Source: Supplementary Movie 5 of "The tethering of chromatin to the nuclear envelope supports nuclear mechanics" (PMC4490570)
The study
The authors film nuclei in living fission yeast (Schizosaccharomyces pombe), which has no lamins, and test how attachment of chromatin to the inner nuclear membrane affects the nucleus's response to mechanical forces. They compare wild type with strains lacking the inner nuclear membrane proteins Heh1, Heh2 and Ima1, alone or in combination.

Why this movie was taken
It is the example nucleus for the double deletion heh1Δheh2Δ. The nuclear envelope is marked with Cut11-GFP, a nuclear pore membrane protein (grey). Right: three z-slices about the centre of the nucleus (labelled z stack 8, 7, 6; 0.4 µm apart), with the computed contour in red; scale bar 1 µm. Left: the 3D surface rebuilt from the z-stack, coloured by local deformation in nm (colour bar 0 to 200, dark blue to dark red). The top and bottom caps of reconstructions are noisier than the middle band. One stack every 2.5 s, stated to run for 5 min; the file has 86 frames, so its exact time span is unsure. No clock is printed.

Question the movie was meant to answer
How does the shape of this nucleus behave over time, and where, how large and how long-lasting are any deformations?

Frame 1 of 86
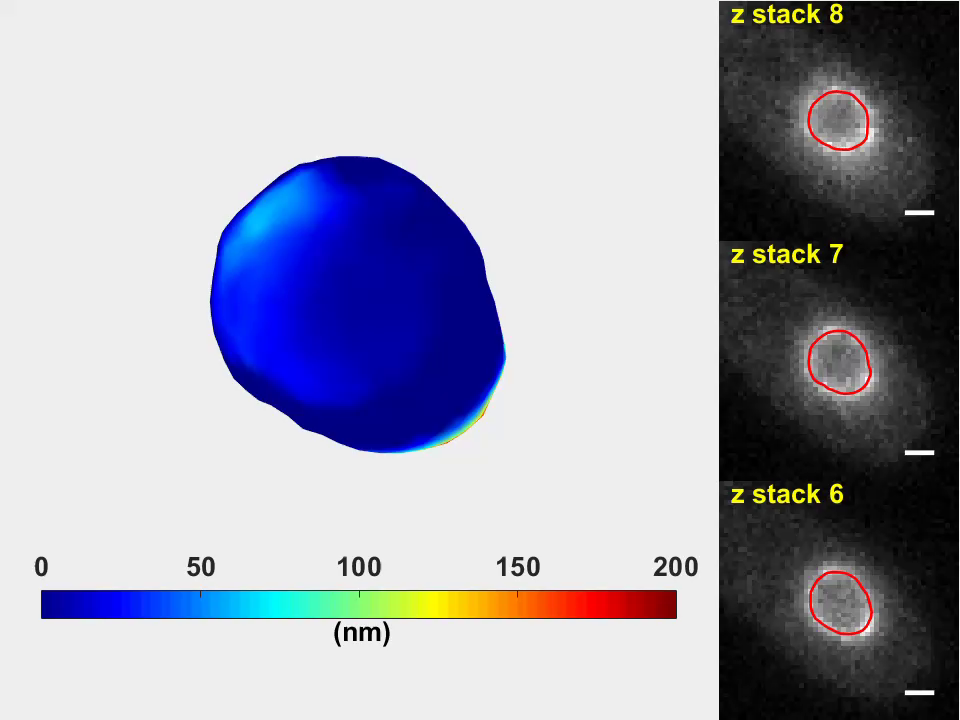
In this fission yeast nucleus, a double membrane studded with pores encloses the chromatin without a lamina to stiffen it. Chromatin tethered to the inner membrane is thought to share the load instead. Heh1 and Heh2, relatives of Lem2 and Man1, are two such tethers; both are missing here, while Ima1 remains. In interphase fission yeast, microtubule bundles lie along the cell's long axis, are coupled to the envelope at the spindle pole body and other sites, and push on the nucleus as they grow against the cell ends. The movie tests whether an envelope with fewer tethers still resists and recovers from such forces.

At the start the nucleus is a single closed body about 2 µm across, with Cut11-GFP forming a continuous rim, so it is not dividing. It is already out of round: one pole bulges, with shallow concavities flanking it, and deformation there reaches roughly 150 nm or more at the visible edge. The opposite shoulder deviates by about 60 nm, and most of the facing surface stays near zero. The bulge appears in the lower two mid-slices, so it is not just cap noise. It points roughly along the cell's long axis, as judged from the cytoplasmic haze, which would fit microtubule force, though microtubules are unlabelled. One frame cannot show whether it persists.

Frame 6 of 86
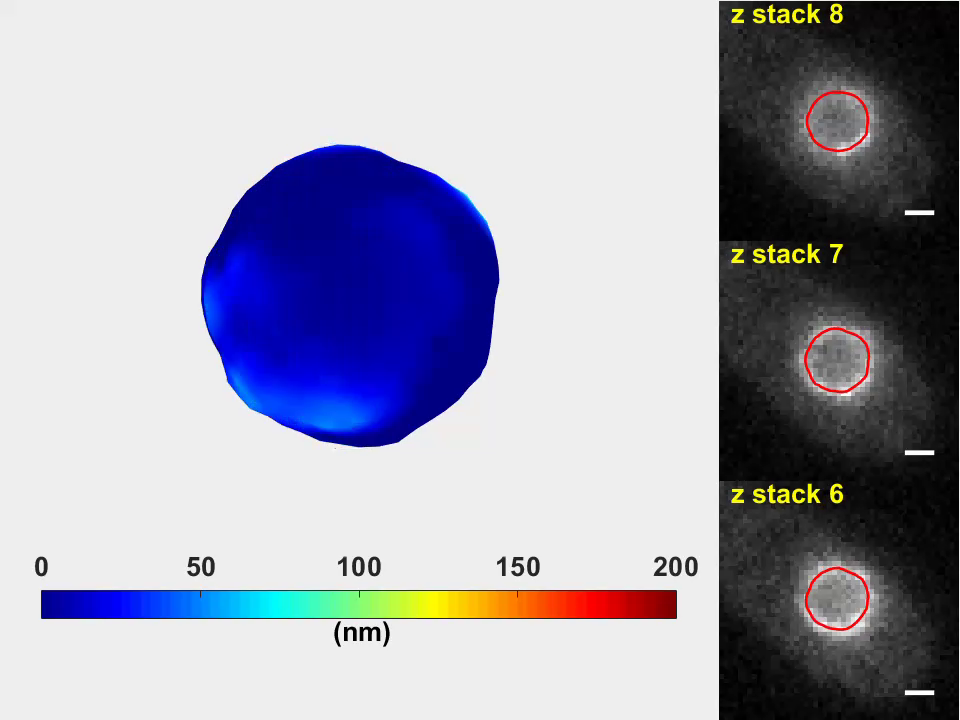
The nucleus loses its first bulge quickly, so an envelope lacking Heh1 and Heh2 can still recover from this deformation. The bulge remains in the second stack, weaker at its visible edge, and is essentially gone in the third, about 5 s after the start. A force that ended or moved, with membrane tension and remaining chromatin attachments (perhaps through Ima1) rounding the envelope, would explain this.

The opposite flank then deforms as a broad crescent, rising to about 100 nm in the fourth stack, shifting along the rim in the fifth, and falling to about 50 nm or less now. All three mid-slices are close to round. This second deformation sits oblique to the apparent cell axis, so it fits a simple push along the axis less well. Shifting microtubule contacts or passive envelope fluctuation are possible, and the smaller changes are below a camera pixel, so contour-fitting error may contribute. So far, deformations last seconds and change site.

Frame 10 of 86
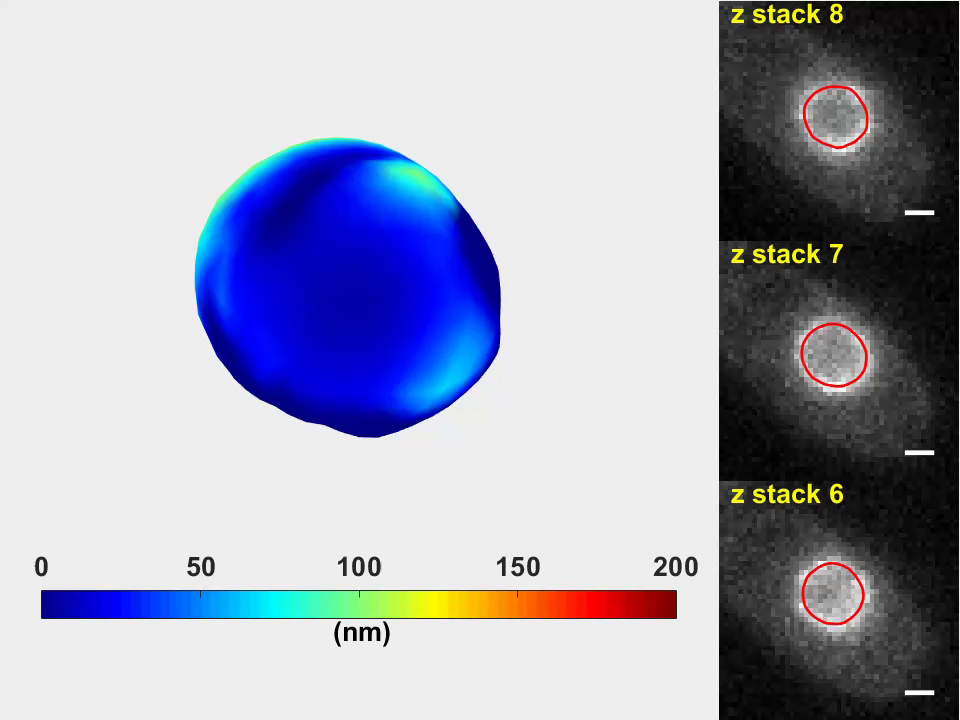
The envelope deforms again almost as soon as it has rounded up, so in this nucleus near-roundness is a brief state. One flank rises to about 100 nm in the next stack, and a second site on the opposite side reaches about 110-120 nm one stack later, both lying roughly across the apparent cell axis. By the following stack a broad crescent of about 110-120 nm has appeared at the pole facing one cell end while the first flank fades. Now the crescent is down to about 90 nm, with patches of roughly 100 and 65 nm elsewhere.

The polar crescent is mostly whole-nucleus movement. In the last two stacks the nucleus shifts by about 0.05-0.13 µm toward that cell end, less than a camera pixel, and at the crescent its outline extends only about 10 nm beyond its usual shape. That would fit microtubules pushing the nucleus along the cell more than denting it. The transverse site that peaked one stack earlier is a real change in outline, of about 85 nm, and suggests sideways pushes or thermal bending of a softly supported membrane. Individual deformations still last only seconds.

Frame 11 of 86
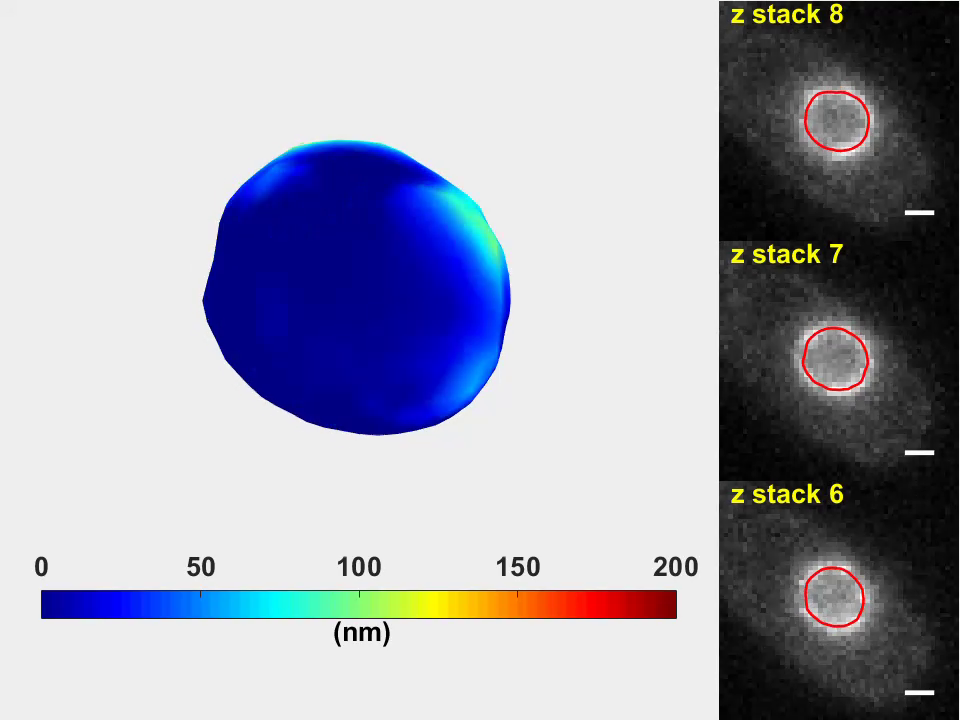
The envelope relaxes at the pole that was deforming while the strain persists on one flank, so strain does not fall everywhere at once. The polar crescent falls from about 90 nm to roughly 70 nm at its remaining edge and 45 nm beside it. The flank patch stays near 90-100 nm for a second stack but stretches along the rim away from that pole, and the neighbouring patch eases to about 50 nm.

The nucleus also slips back by about 0.08 µm within the cell, partly toward the opposite cell end. The larger step in the mid-slices is shared by the surrounding cytoplasm, so it is movement of the whole field. The polar deformation eases as the earlier displacement partly reverses, which would fit a microtubule push ending or changing direction. The flank's slower change could reflect a lingering contact or slow membrane relaxation. The surface also gains a corner on its other side that scores near zero and is only faintly echoed in the middle slice, so it may be a fitting artefact.

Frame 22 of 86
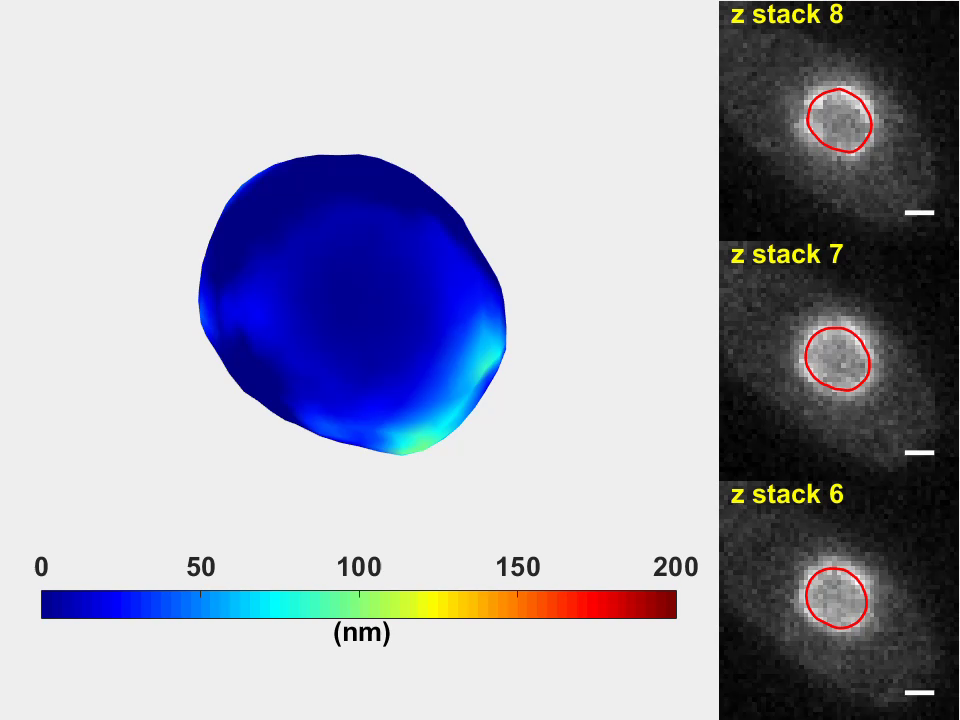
The envelope now yields mostly at one place instead of letting the deformation wander. A bulge of about 140 nm appears in the next stack at the pole facing one cell end, opposite the pole that relaxed earlier. It gives way for one stack to a crescent of about 90 nm on the adjoining flank, then returns at about 150 nm. It eases to roughly 105-115 nm, climbs to nearly 145 nm, dips to about 80 nm, and is now about 95-100 nm and splitting into two patches. Since its return it spans nine stacks, about 20 s at the stated interval, so the earlier picture of deformations lasting only seconds no longer holds.

The first two peaks barely show in the mid-slices, so they probably lie off the mid-plane. From frame 15 the slices support the bulge, becoming slightly oval along the apparent cell axis, while the nucleus shows little net displacement. Fission yeast microtubules can push against a cell end for tens of seconds, so a sustained but fluctuating load through an envelope attachment probably explains this. Weak chromatin support without Heh1 and Heh2 could let it grow or slow its recovery, but force and stiffness cannot be separated here.

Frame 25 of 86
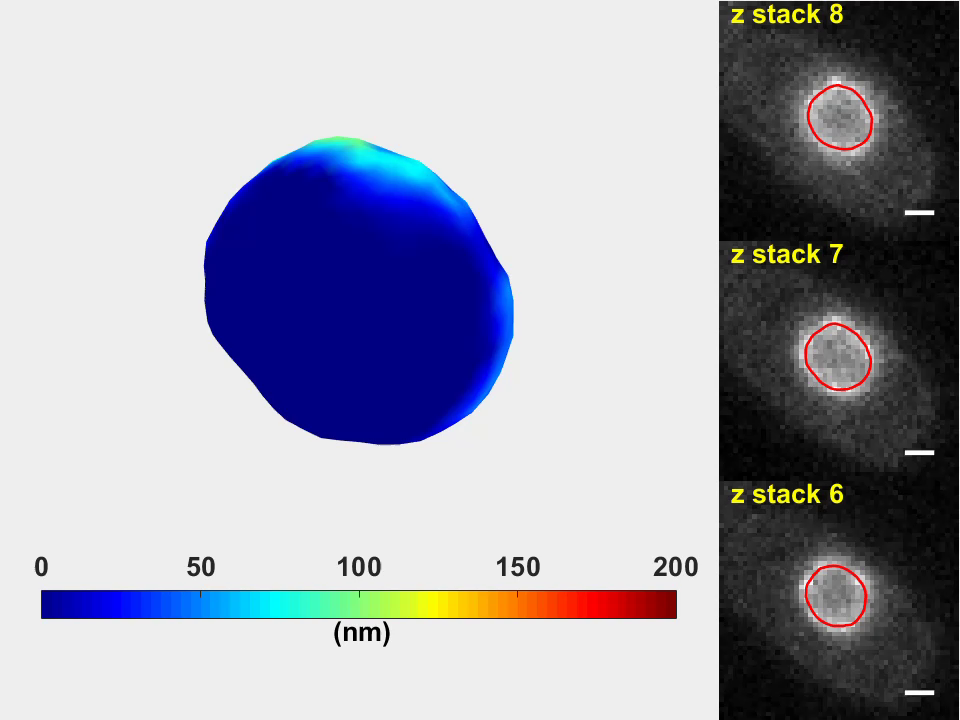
The long-lived bulge gives way within a single interval, so the envelope without Heh1 and Heh2 can still recover quickly after holding a deformation. The two patches first merge again at about 115-125 nm, while the opposite pole rises to roughly 80-100 nm for one stack. Both ends of the nucleus are then deformed along the apparent cell axis, as forces toward the two cell ends might do. The bulge next narrows to about 100-110 nm and slides toward one flank, then disappears 2.5 s later. In all, it lasted about eleven stacks, or roughly 25 s, and nearer 30 s if its interrupted first appearance in frame 12 is counted.

The abrupt loss after slow fluctuation suggests that a sustained load was released, probably by microtubule shrinkage or a lost contact, though a jump in the contour fit could exaggerate its speed. A new crescent of about 95 nm now occupies the opposite flank, oblique to the cell axis, as the nucleus shifts about 0.05 µm that way. That shift is far below a camera pixel and the mid-slices keep their slight oval along the cell axis, so a redirected force remains tentative.

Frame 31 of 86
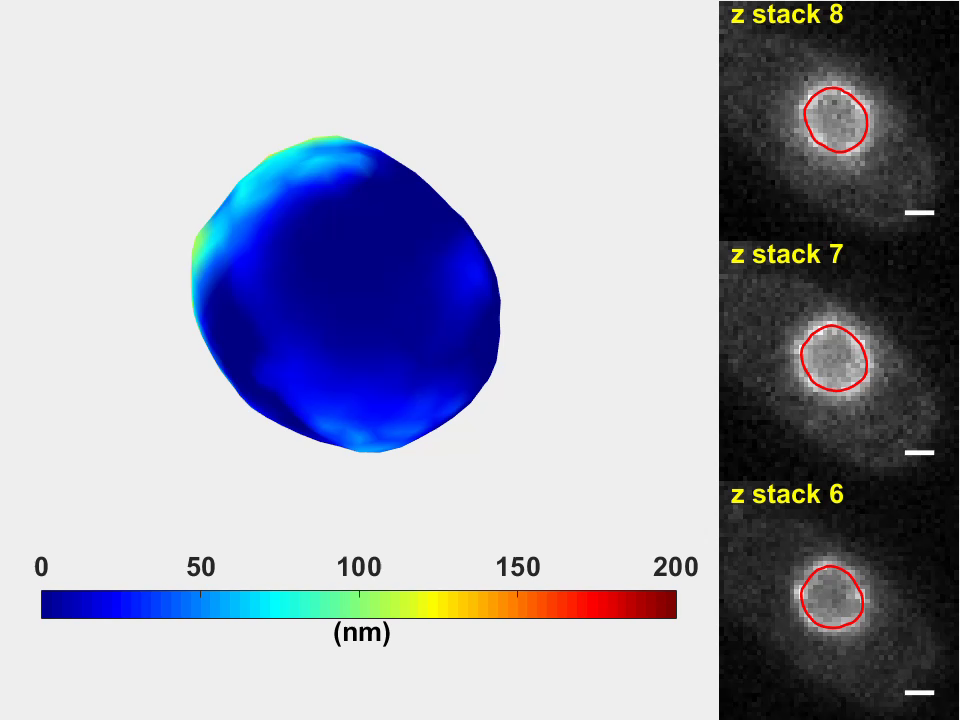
The envelope forms another strong outward bulge, then relaxes in steps, so without Heh1 and Heh2 it still recovers on this occasion. The frame-25 crescent weakens as a roughly 95 nm patch returns for one stack where the released bulge last sat, so that release was not quite final. A shoulder oblique to the apparent cell axis then jumps to about 155-160 nm, holds near 155 nm beside a shallow concavity, falls to about 70-75 nm, then about 35 nm, and is nearly flat now. The whole episode takes about 10 s. This stepwise decline differs from the earlier bulge's abrupt loss, and would fit a local push fading gradually or slow viscous return of the envelope and chromatin.

As it relaxes, weaker patches appear elsewhere, and a crescent of roughly 75-110 nm now occupies the pole facing one cell end. The nucleus elongates slightly along the cell axis and shifts about 0.1 µm partly toward that end. This shift accounts for most of the crescent, since the outline there extends only about 20 nm. Microtubules may be redirecting force there, but the shift is less than a camera pixel.

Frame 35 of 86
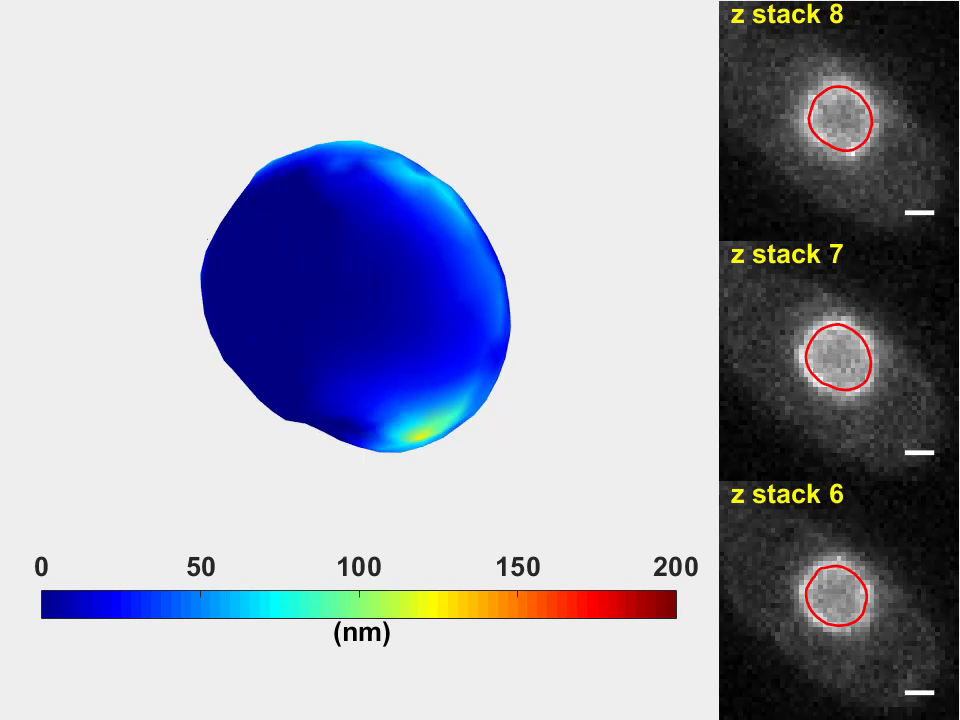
The envelope lets its earlier polar bulge go and yields near the opposite end of the nucleus, a rough reversal along the cell axis. The frame-31 crescent shrinks to a thin rim within one stack. By frame 33 most of the visible surface is near zero, with only about 50-70 nm left in scattered rim patches. One stack later a broad crescent of about 110-115 nm appears near the pole facing the other cell end. It then narrows to about 115-125 nm beside a shallow concavity, while the neighbouring flank rises to about 65-70 nm.

Over these four intervals the nucleus drifts about 0.1 µm back, partly toward that cell end, which returns it close to its average position. A larger step in the mid-slices at frame 33 is also seen in the surrounding cytoplasm, so much of it belongs to the whole field. The loss of the first crescent therefore largely follows the nucleus moving back, whereas the new bulge extends the outline locally by about 40-55 nm. A change in the balance of microtubule forces between the two ends would fit both. Fluctuation or fitting error remains possible.

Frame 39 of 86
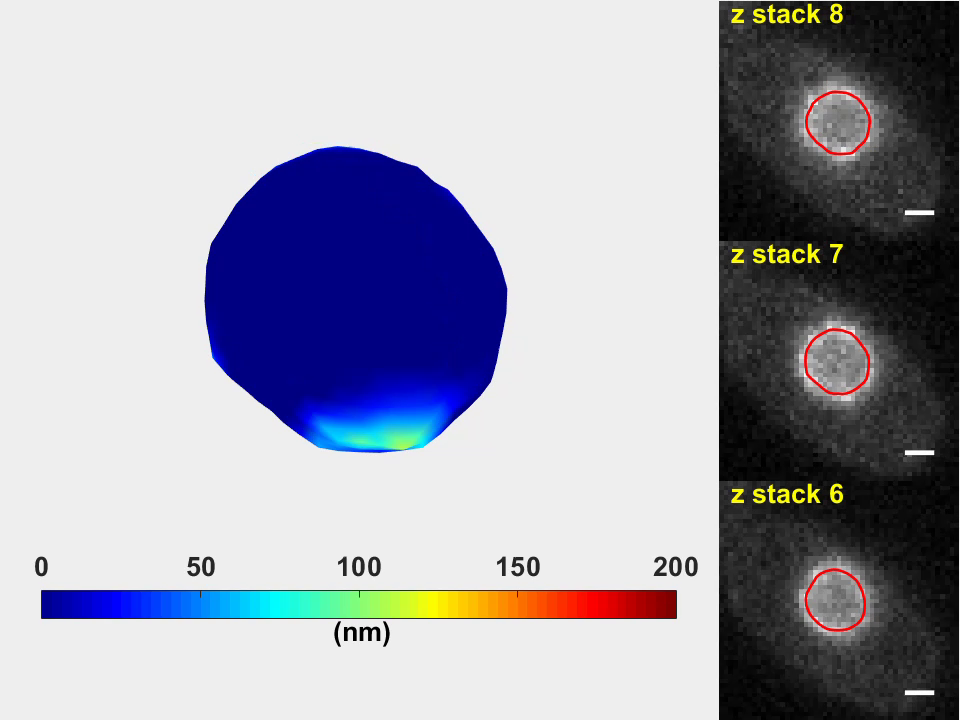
The envelope briefly yields at two opposite sites, then the strain settles at one of them, so without Heh1 and Heh2 it fails to round up fully for over 10 s. The frame-35 bulge drops to about 40 nm in one interval as a crescent of about 115 nm rises opposite. One stack later both sites are strained, at roughly 85 and 95-105 nm. The newer crescent then fades to near zero over 5 s, while the original site holds about 85-105 nm.

The nucleus itself hardly moves, by about 0.04 µm; the larger step in the mid-slices at frame 37 is shared by the cytoplasm. Fluctuating opposed microtubule pushes, with one fading, could explain the alternation, and reloading of the same site suggests a persisting contact or a locally soft patch. The two sites now sit oblique to the cell's long axis, which fits a purely axial push less well. The reconstructed outline matches the middle slice closely, so the surface is viewed along z and these sites belong to its side, not its noisy caps. Even so, the mid-slices change by only about 10-60 nm, so contour error may contribute.

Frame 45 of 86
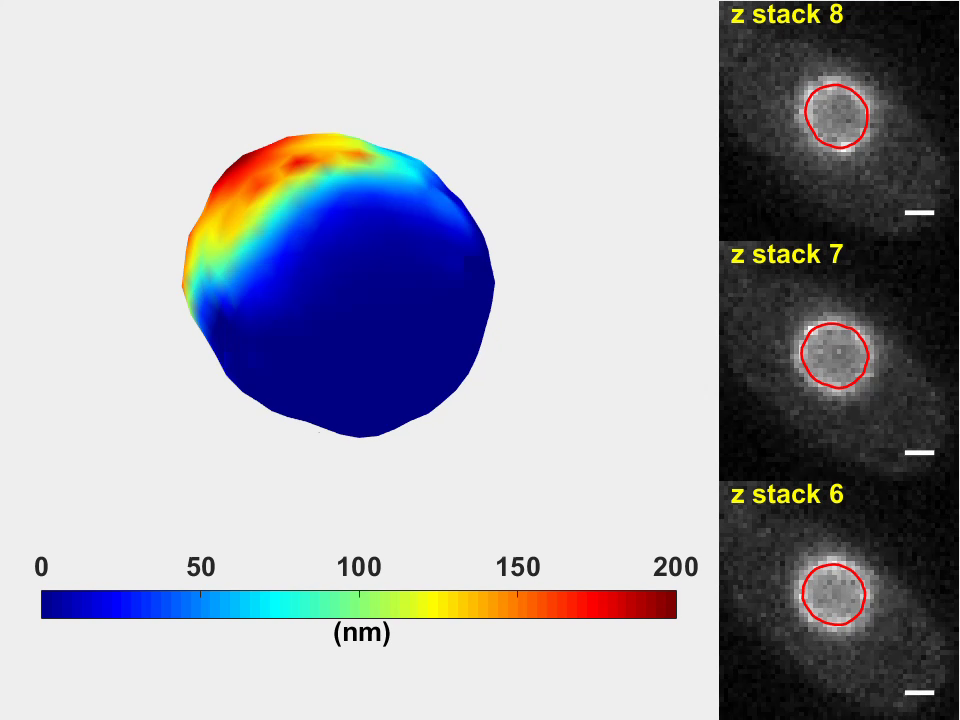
The nucleus is now carried toward one cell end over about 10 s, and the deformation scored on its leading side climbs to its largest value so far. The previously strained site holds about 80-105 nm for two more stacks. It then fades to about 60 nm while the opposite site rises to about 95-100 nm. That deformation spreads along the adjoining flank as a broad crescent, climbing through about 115 and 155 nm to nearly 200 nm, the top of the scale, as the old site falls to near zero.

Most of this peak is movement of the whole nucleus. It shifts about 0.2 µm partly toward that end, while the outline at the crescent extends only about 10-30 nm beyond its usual shape in the mid-slices. The map therefore seems to count displacement as well as shape.

The steady movement points to a sustained load rather than random flicker, probably microtubule force building toward that cell end. Weak chromatin support without Heh1 and Heh2 is not needed to explain a rigid shift. The peak lies roughly along the apparent cell axis, and no large local bulge is established at this stage.

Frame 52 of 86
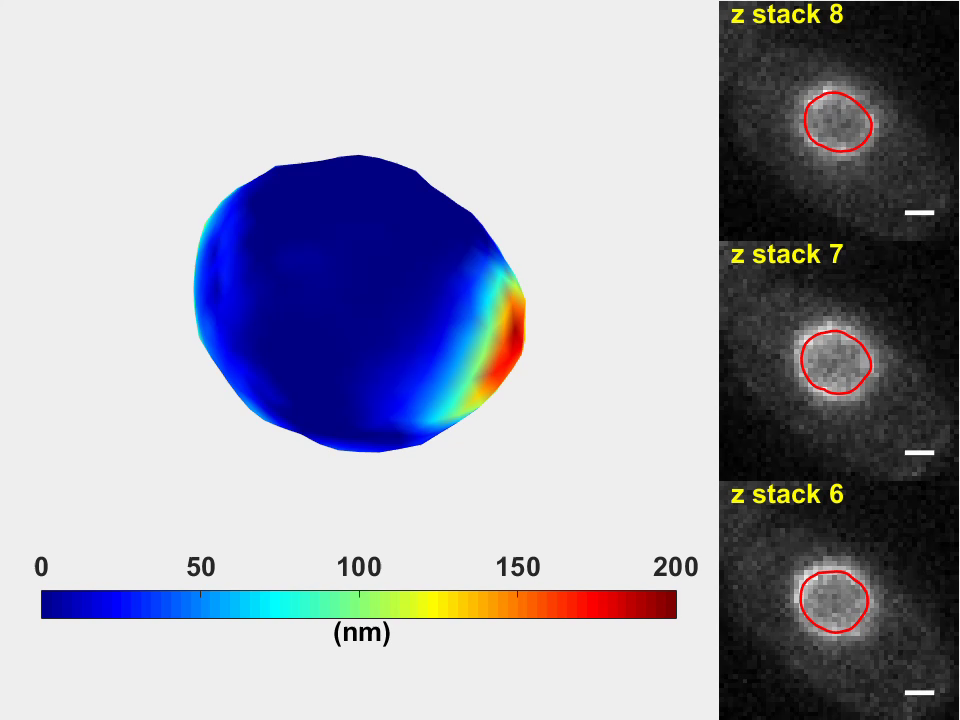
The envelope now truly bulges at the leading end of the displaced nucleus, then the strain switches to the opposite end within two intervals. After dipping to about 165 nm, the leading side climbs to the 200 nm ceiling of the scale by frame 48 and stays there for three stacks, broadest at frame 50, so its true height may be larger. It falls to roughly 130-150 nm, then about 60-70 nm now, having lasted about 25 s including its earlier rise. As it collapses, a new bulge reaches about 185-190 nm near the other end, having been barely visible one stack before.

The mid-slices become clearly oval along the apparent cell axis, about 15-20% longer than wide, so real elongation of roughly 0.1 µm adds to the displacement. The nucleus then returns about 0.2 µm, partly toward the new bulge, which extends the outline by about 80-120 nm in all three slices. Slow loading, abrupt release and reversal would fit opposed microtubule pushes, one ending as another dominates. Weak chromatin support without Heh1 and Heh2 may permit such large excursions, yet the envelope still recoils in seconds.

